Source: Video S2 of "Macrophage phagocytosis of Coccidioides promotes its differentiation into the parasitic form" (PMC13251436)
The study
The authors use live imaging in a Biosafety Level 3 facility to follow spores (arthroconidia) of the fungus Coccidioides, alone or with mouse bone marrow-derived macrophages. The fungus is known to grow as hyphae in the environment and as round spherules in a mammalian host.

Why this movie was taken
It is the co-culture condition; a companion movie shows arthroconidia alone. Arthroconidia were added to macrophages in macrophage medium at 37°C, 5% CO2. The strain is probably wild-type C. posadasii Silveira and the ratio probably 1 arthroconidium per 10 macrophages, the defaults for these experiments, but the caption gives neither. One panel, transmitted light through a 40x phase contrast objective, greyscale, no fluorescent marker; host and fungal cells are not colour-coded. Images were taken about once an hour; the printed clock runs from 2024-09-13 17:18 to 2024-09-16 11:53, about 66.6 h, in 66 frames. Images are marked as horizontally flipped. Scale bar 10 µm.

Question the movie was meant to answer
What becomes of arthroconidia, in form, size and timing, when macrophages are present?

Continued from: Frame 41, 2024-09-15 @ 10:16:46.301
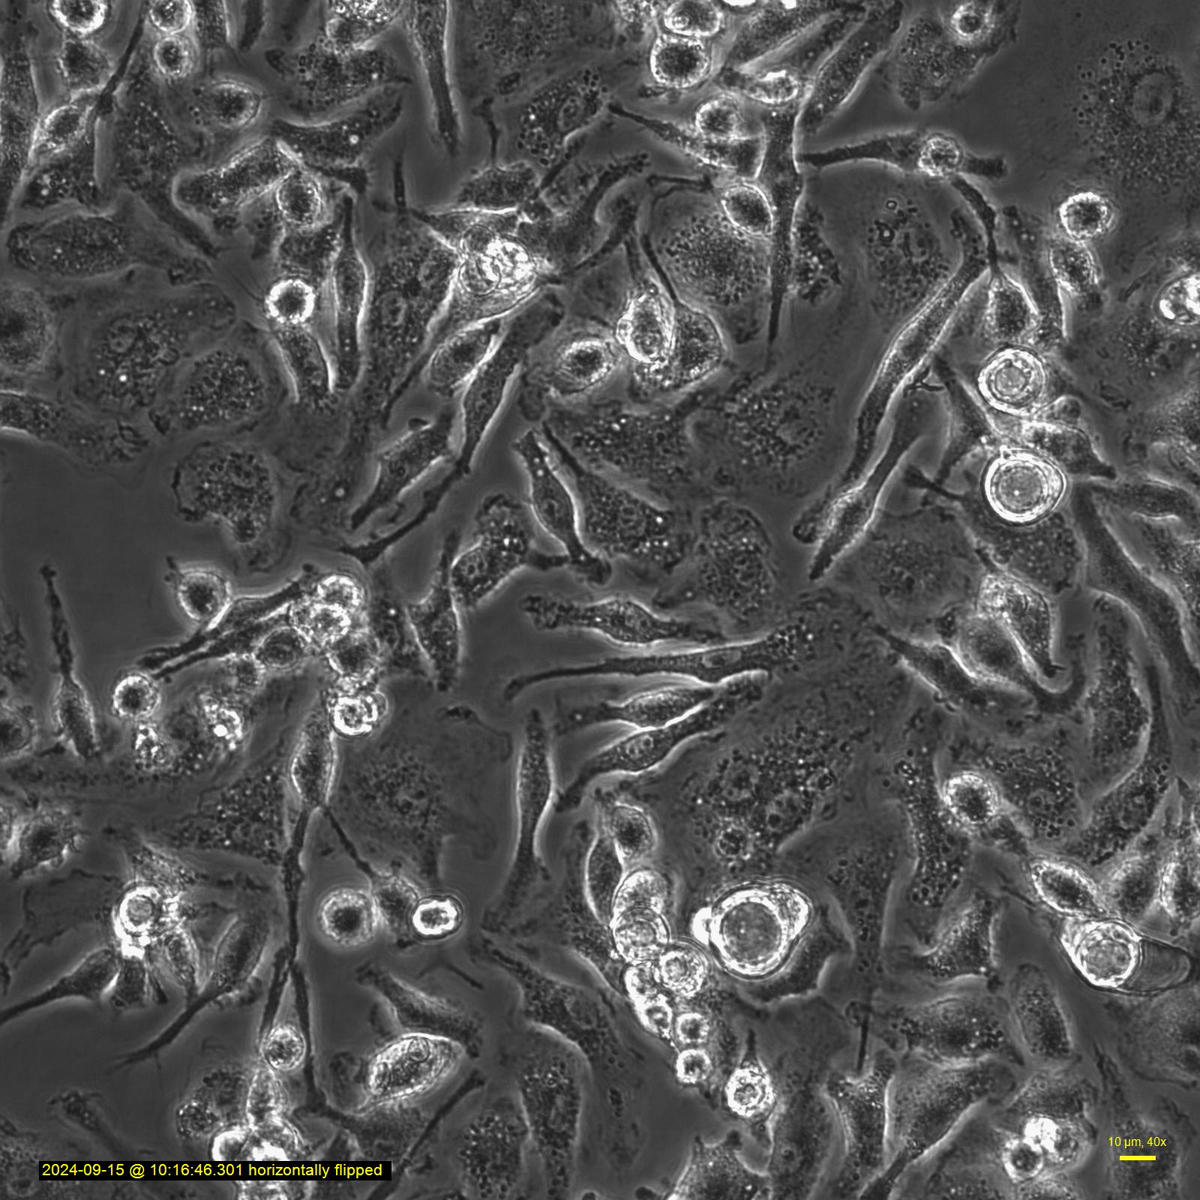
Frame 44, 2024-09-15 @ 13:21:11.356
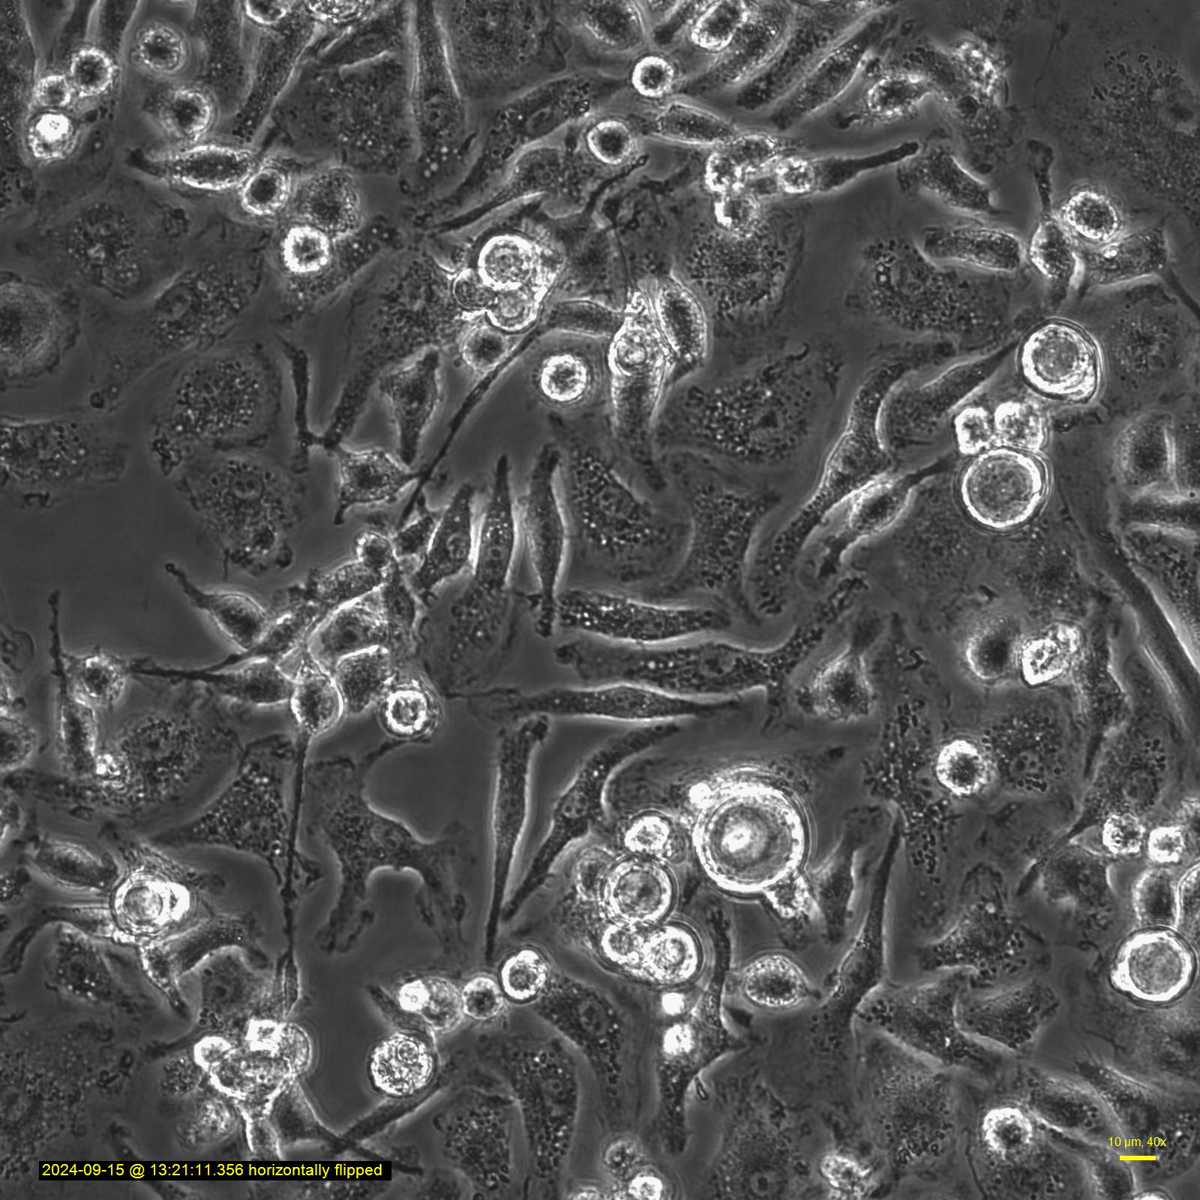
The spherules keep swelling, and their size is now outgrowing the macrophages' ability to enclose them. The largest widens from about 22 to 30 µm across its outer outline in three hours (44.0 h). Its granular interior expands too, from roughly 15 to 21 µm, so thickening of the rim or a spreading host cell cannot explain the gain. Other spherules grow more slowly, to about 21–23 µm, and in the chain beside the largest some smaller bodies now show sharp double rims near 15–18 µm, probably younger spherules. Such spread suggests asynchronous starts or different growth rates.

The lobed host rim on the largest is reduced to small bright lobes at its edge, and the one at the spindle's tip no longer shows the trailing cell; both now look attached to, rather than enclosed by, macrophages. A bright central patch in the largest could be a forming vacuole or phase lensing; no segmentation or hypha is evident. Elsewhere, a two-lobed bright cell separates into two round ones by 12:19, probably another macrophage division.

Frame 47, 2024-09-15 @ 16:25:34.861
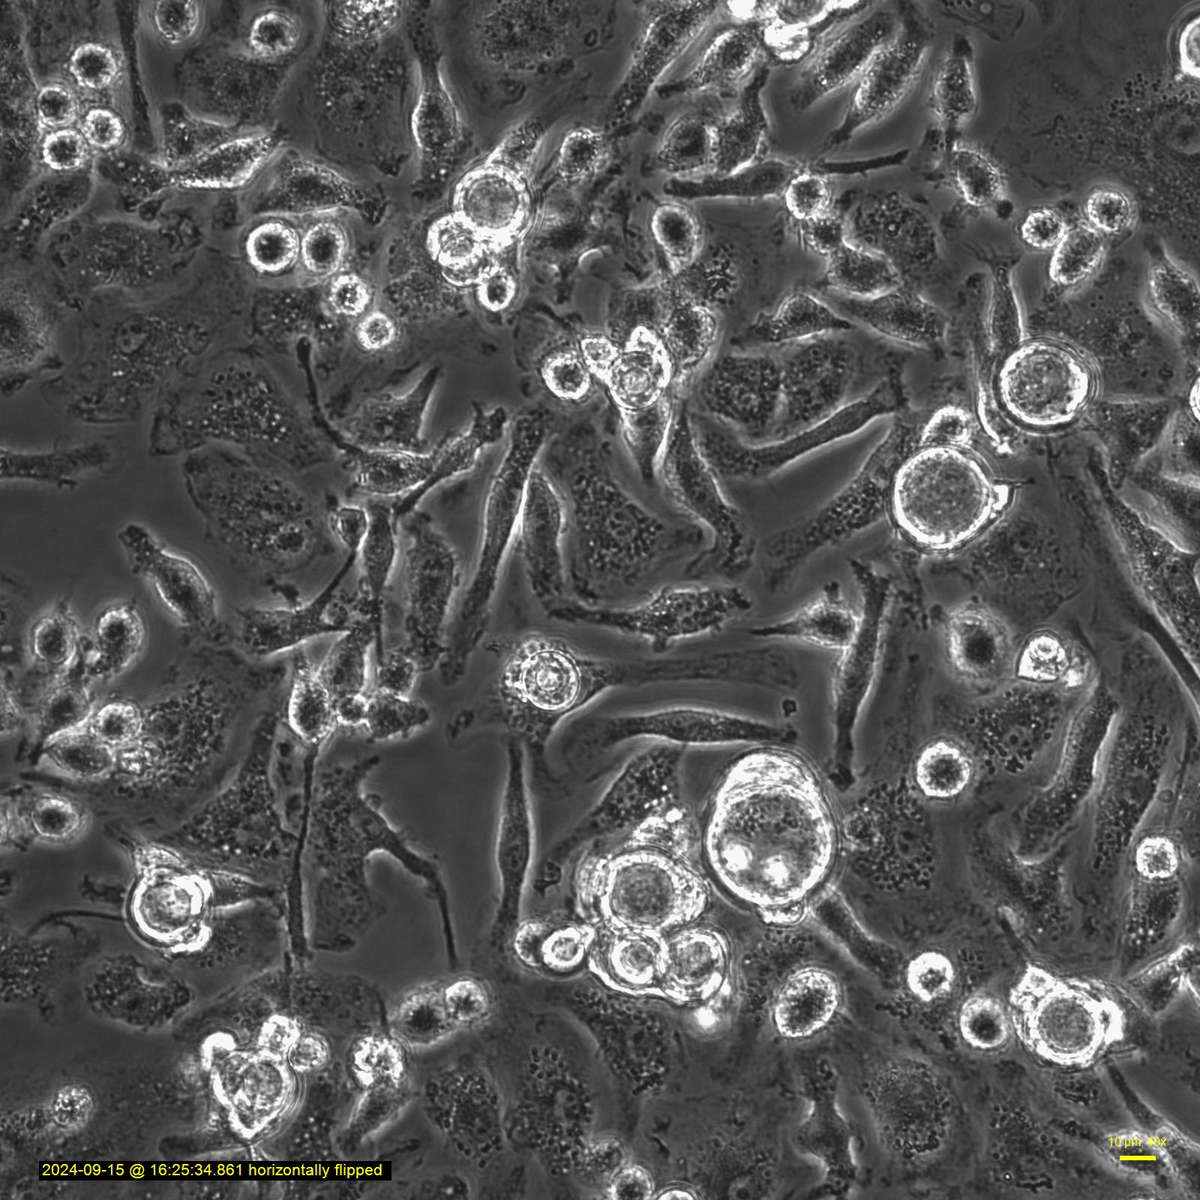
The spherules keep growing isotropically at 47.1 h, while macrophages gather on them again. The upper of the neighbouring pair widens from about 21 to 26 µm and the lower from about 23 to 29 µm, roughly doubling in volume. The largest reaches about 34 µm without its host cap, and its granular interior now fills more of the outline, suggesting cytoplasmic expansion with a relatively thinner rim.

A granular, folded host cell gathers against the largest by 14:22 and later caps one side. Lobed cells surround another spherule, clean-rimmed at 15:24, within the next hour, and the central cluster acquires a similar sheath. The macrophages are probably attempting to wrap or spread over targets too large for ordinary phagocytosis. This qualifies my earlier note: loss of enclosure is not one-way.

The largest spherule's central bright patch was gone by 14:22, so it was not a lasting vacuole; the two bright bodies there now could be vacuoles or overlying host material. Neither segmentation nor hyphae are evident, and other macrophages still crawl.

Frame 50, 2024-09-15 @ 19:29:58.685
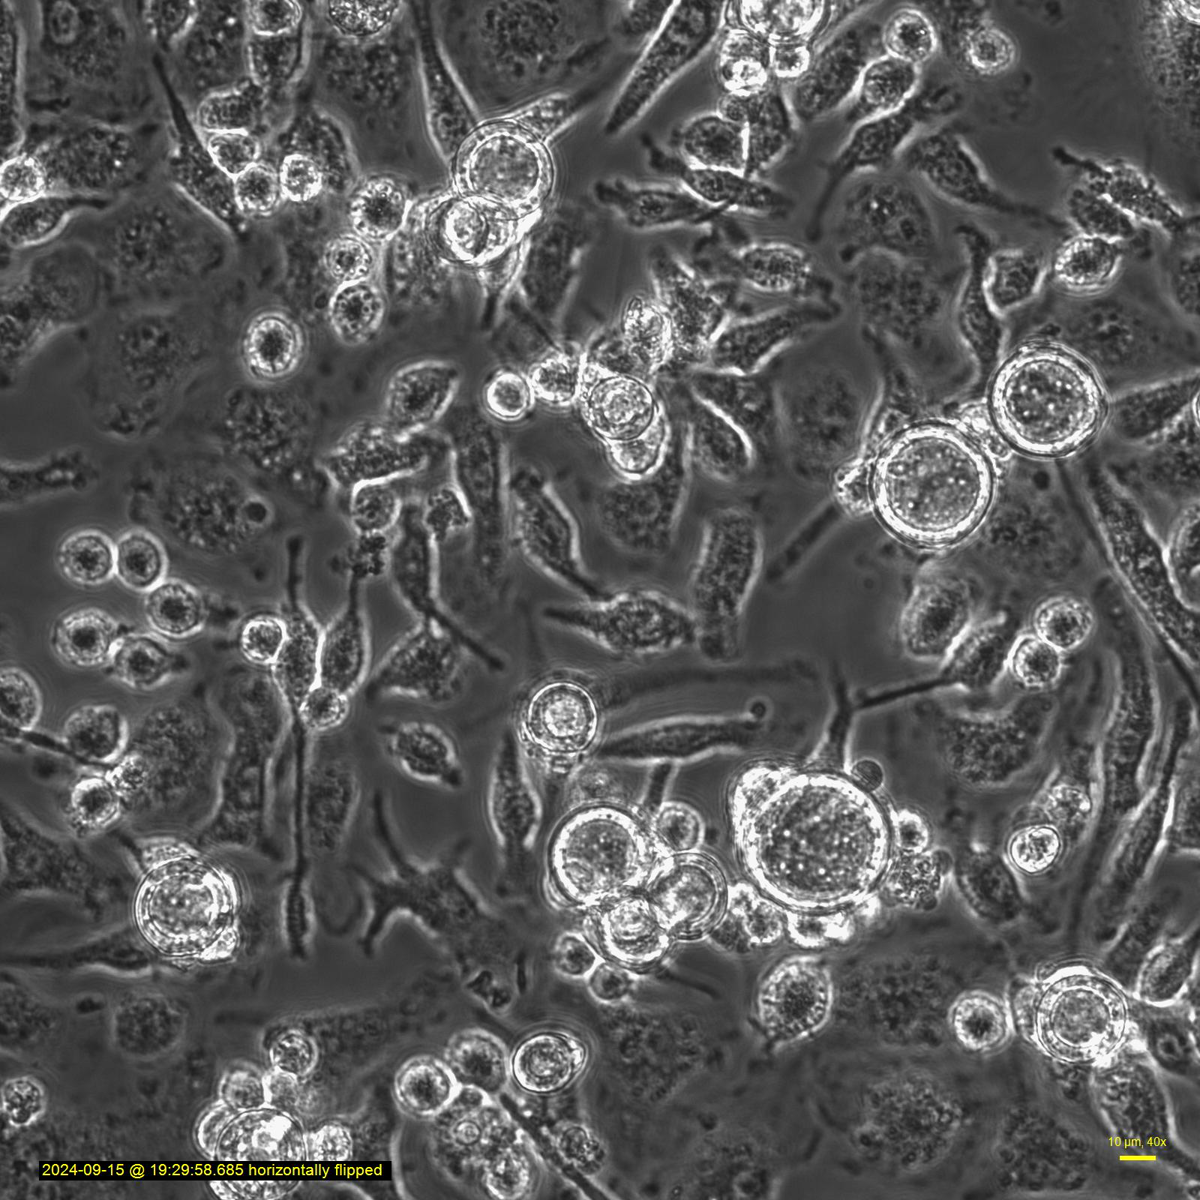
The largest spherule grows on at 50.2 h but is already slowing, and macrophages meet it as a crowd instead of engulfing it. It widens from about 34 µm at 16:25 to 38 µm at 18:28, then gains little by 19:29. The neighbouring pair reaches roughly 30 and 32 µm, the lower one gaining about half in volume. Smaller spherules show clear double rims at about 17–27 µm, so growth remains asynchronous.

The host cap on the largest persists to 18:28, then shrinks to a side patch while several small, lobed cells line its edge. The sheath over the adjoining cluster has also largely withdrawn, so wrapping looks repeated and unstable; contact is not stopping growth.

A second fungal form probably now arrives. At 19:29 a straight, parallel-sided filament about 3 µm wide, with a blunt tip, lies among macrophages beside a small spherule and runs in from outside the view. A hypha fits best, though one frame cannot exclude a thin macrophage process.

The two bright bodies in the largest spherule give way to scattered bright granules, also seen in the pair, perhaps lipid droplets or small vacuoles. They form no partitions, so endospores remain unproven.

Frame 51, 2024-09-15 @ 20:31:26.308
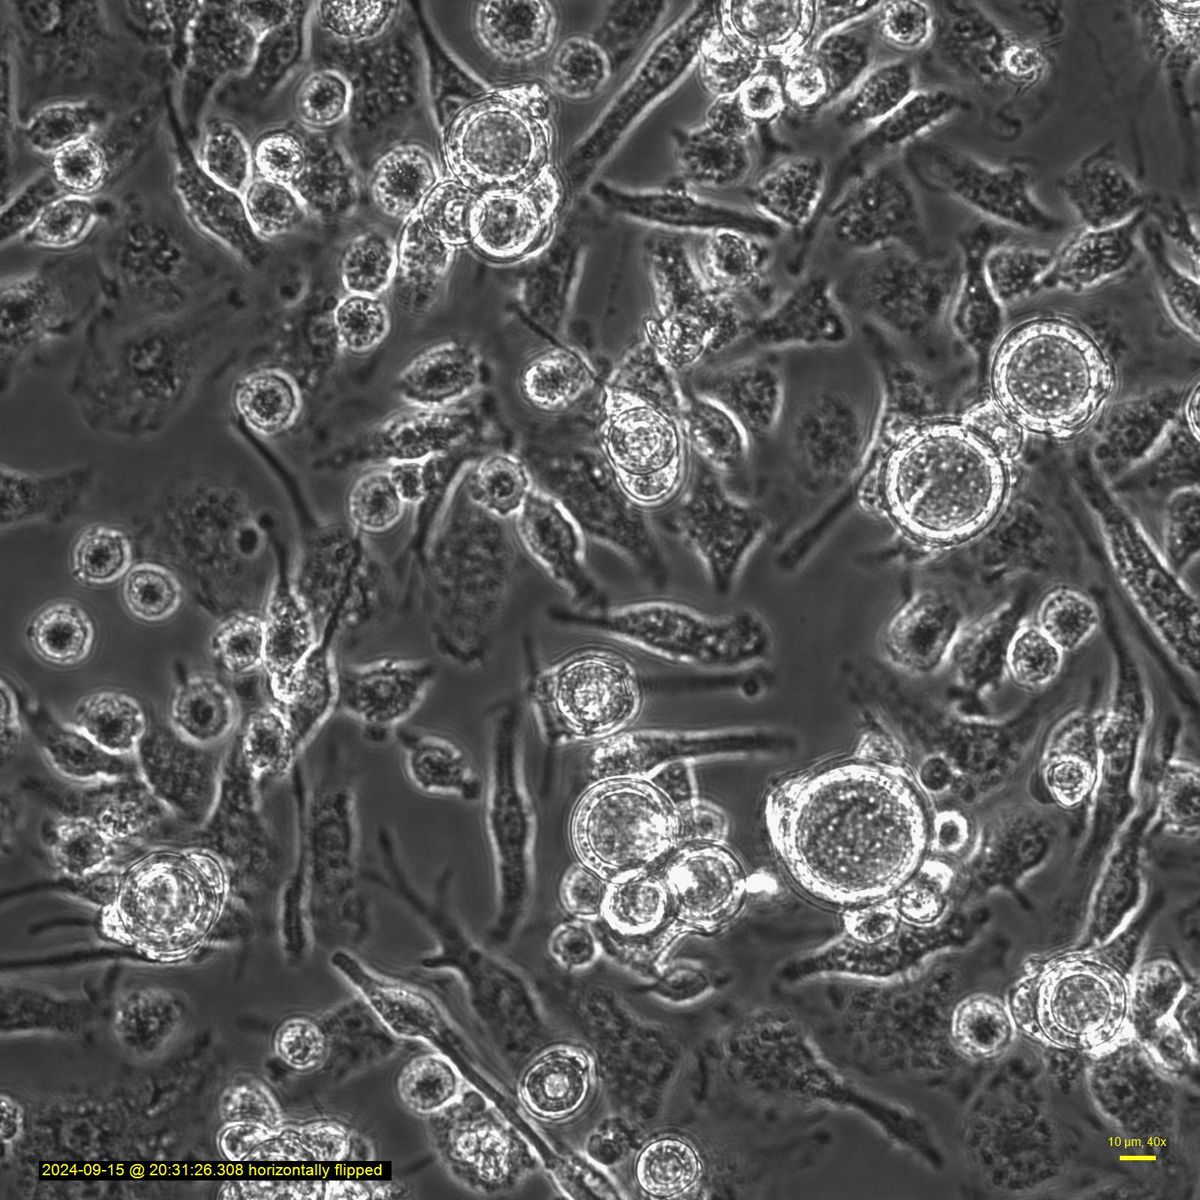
The fungus now also grows as a filament: a blunt-tipped, parallel-sided tube about 3 µm wide advances roughly 60 µm in this hour (51.2 h), passing between macrophages and small spherules. Tip growth of a hypha fits the straight course, even width and speed better than a macrophage process. It enters from outside the view, so its parent spore is unknown, and none of the spherules here visibly produced it. A granular macrophage body already lies along it just behind the tip.

The spherules, by contrast, show little further swelling. The largest stays near 38–39 µm across and the neighbouring pair near 30–32 µm, although one hour is too short to separate a real slowing from measurement error. Even growth and polarised growth therefore occur in the same culture at the same time.

The small host cells bridging the largest spherule to the adjoining cluster have mostly gone, opening a gap occupied by one bright body. Traction by attached macrophages could have shifted them apart. A short bright line crosses the edge of the lower paired spherule's interior; it could be a wall fold, an overlying host cell or an early cleavage furrow. No endospore is recognisable.

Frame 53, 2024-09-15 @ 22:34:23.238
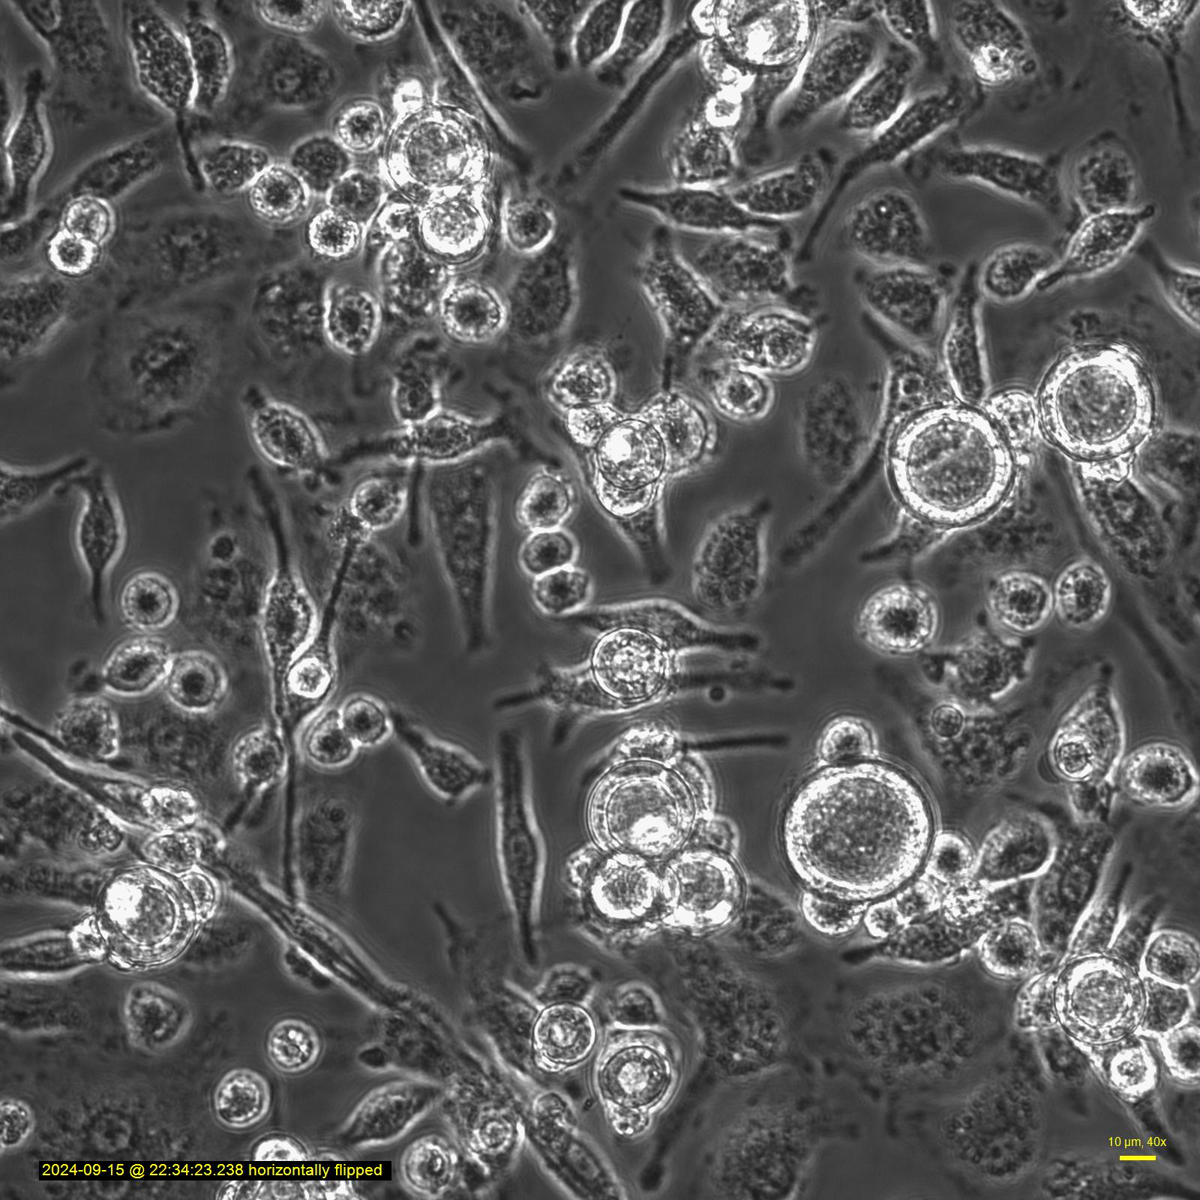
Hyphae are crossing the culture as the largest spherules hold their size at 53.3 h. The blunt filament tip advances another 50–60 µm or so by 21:32. By 22:34 two near-parallel filaments run through, one reaching out of view and the other ending just inside it, with more than 200 µm of straight tube visible. Rounded and elongated macrophages gather along this line, probably using it as a surface to crawl on or trying to engulf it.

The largest spherule remains near 38–39 µm and the neighbouring pair near 30–32 µm, essentially unchanged since 19:30, after the largest had gained about 4 µm in the preceding three hours. A shift from swelling to internal maturation is possible, but wall stiffening, nutrient limits or host contact could also slow growth. The largest spherule's interior becomes finely and more evenly granular. A diagonal line crosses part of the lower paired spherule's interior, keeping cleavage possible, but a fold or overlying cell would look similar. Several smaller spherules hold large bright patches, consistent with vacuoles or lensing by dense contents.

Elsewhere a rounded macrophage replaces the stub on the largest spherule, and others crowd its lower side. No endospores are visible.

